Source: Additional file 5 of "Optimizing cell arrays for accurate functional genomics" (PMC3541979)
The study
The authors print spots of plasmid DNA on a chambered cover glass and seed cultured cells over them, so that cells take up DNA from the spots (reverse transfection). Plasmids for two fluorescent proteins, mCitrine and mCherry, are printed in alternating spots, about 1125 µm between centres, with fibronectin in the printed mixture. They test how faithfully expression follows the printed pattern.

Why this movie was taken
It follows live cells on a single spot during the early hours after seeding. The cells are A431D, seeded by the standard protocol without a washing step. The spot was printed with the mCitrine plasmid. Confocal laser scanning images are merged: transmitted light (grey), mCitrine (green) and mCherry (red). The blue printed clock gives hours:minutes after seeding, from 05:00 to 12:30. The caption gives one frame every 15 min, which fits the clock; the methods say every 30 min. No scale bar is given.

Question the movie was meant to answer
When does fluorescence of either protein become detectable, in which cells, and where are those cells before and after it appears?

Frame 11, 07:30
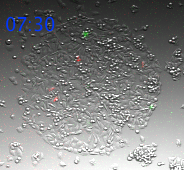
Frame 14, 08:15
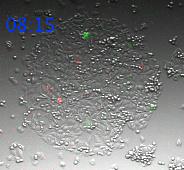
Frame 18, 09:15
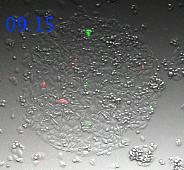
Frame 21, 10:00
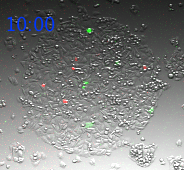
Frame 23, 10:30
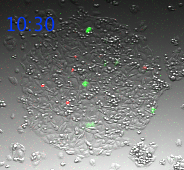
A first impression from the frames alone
The upper mCherry pair behaves like the two daughters of one division. Seen: the single mCherry signal compacts and brightens by 07:15. It is two stacked bodies at 07:30 and two separate, roughly parallel, dimmer bars at 07:45. The bodies then move steadily apart until 11:00, condense together at 09:15 and fade over much the same period after 11:15. Established: mitotic cells round up and then give two daughters that share cytoplasmic protein. Inference: rounding, splitting into similar parts and later parallel behaviour fit division better than two unrelated neighbours, although neither cleavage nor chromosomes can be seen. If so, the foreign mCherry signals come from four founders rather than five, and counting bright cells overestimates cross-contamination events.

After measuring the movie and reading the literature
One red signal becomes two; division possible, unproven
In one of the red-fluorescent sites in a spot of cultured cells, a patch the size of a single cell separates into two patches with no loss of total light, which fits one cell dividing but does not prove it.

What is missing comes first. No nucleus, cleavage or cell outline can be resolved, no proven division is available for comparison, and the prediction that the two bodies later behave alike failed. The claim rests on one event, at one of three early mCherry sites in one movie.

On a spot printed with mCitrine plasmid, a few cells make mCherry, so they probably took up DNA elsewhere. At the upper site one red patch is present from 06:30 to 07:30 and two separate bodies from 07:45. Drift is at most 0.2 px and no frame repeats. Total red is conserved: 1339 and 1337 before, 1415 and 1403 after.

Was the patch one cell? Counting components cannot say: two real cell images placed up to 3 px apart always merge. Shape says more. In frames 9 and 10 the long axis is 2.1 and 2.5 px. Single bodies are that compact in 62% and 83% of images; superposed pairs 2 px apart in 2% and 13%, and 3 px apart never at full brightness. So it was one cell, or two overlapping within about 10 µm. The test was chosen after the fact.

Much of the reader's other evidence fails. The patch does not compact, and other mCherry cells brighten in the same interval. The lower body holds 1.35-2.5 times the upper for six frames. Frame-to-frame changes correlate at 0.10 (intensity) and -0.30 (area). At 09:15 the lower body shrinks but the upper grows. Only the lower fades to background; the upper ends at 849.

In HeLa and U2OS cells plasmid expression appeared only after mitosis, usually 2-5 hours later and comparably in both daughters (PMC8776997). Red sister pairs are therefore expected, but a new mitosis an hour after first detection would be unusual, if A431D behaves alike. The left mCherry pair starts 4.6 px apart and drifts to 34.7 px with no split seen, so close pairs can separate without a visible division.

I estimate 45% division in view, 25% sisters of an earlier division, 25% unrelated neighbours, and the rest lobes or artefact. 'Four founders rather than five' is possible but not shown; the left pair could also be sisters.

Fig 3c shows one patch at 7:30 and two at 8:45 without comment; the other figures show different experiments. The other movies start at 24 h, are partly saturated and cannot test it.

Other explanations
Sisters of an earlier, unseen division, overlapping until 07:30: about 25%. For: expression 2-5 h after mitosis in both daughters is the usual course in HeLa; conserved total follows if both were lit by frame 10. Against: they would have to overlap within about 2 px (10 µm) to look so compact.
Unrelated touching or overlapping cells: about 25%. For: two real cell images 0-3 px apart always segment as one component (48/48 at each), so component counting alone cannot exclude them; the left mCherry pair starts 4.6 px apart in frame 8 and ends 34.7 px apart with no split seen; seeding is clumped, so the random-placement figure is too strict; later changes are uncorrelated. Against: compactness; among green sites the closest pair of first positions is 9.5 px apart.
One cell with two lobes or fragments: under 5%. For: the central green site shows two peaks in frames 19-22 and later. Against: the red bodies end 14-17 px apart.
Imaging artefact: under 2%. Against: no drift or repeats, signal far above noise.

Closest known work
PMC8776997 (passages opened): HeLa and U2OS, live; plasmid RFP only after mitosis (0 of 594 HeLa cells before), usually 2-5 h later, comparable in both daughters. Same: lipid-type plasmid transfection, red reporter, red sister pairs. Differs: mitosis was seen there and came before expression; here the split follows expression and is not proven to be mitosis.
PMC3541979 (source, opened): same movie; sisters not discussed.
PMC5775383 (listing only): tracking of transfected CHO cells in droplets; not opened.
Searches on array contamination and sibling counting listed no paper correcting contaminant counts for sisters, judging by titles and openings. Left as new: only a possible single instance of a contaminant counted twice.

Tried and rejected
Rounding as evidence: area rises and the other red cells brighten in the same interval. Parallel behaviour: correlations near zero or negative. Joint fading: only the lower body is lost. Segmentation alone: cannot separate one cell from two within 3 px; shape helps, but that test was chosen after the fact and its pairs are built from post-split cells. HeLa red mass as a positive control: saturated and total doubles. Two outlines before 07:15 (the reader's refutation): not resolvable at about 5 µm/px. No proven division was available as a positive control. First draft said condensation occurred in four of five cells; the recount is three of five.

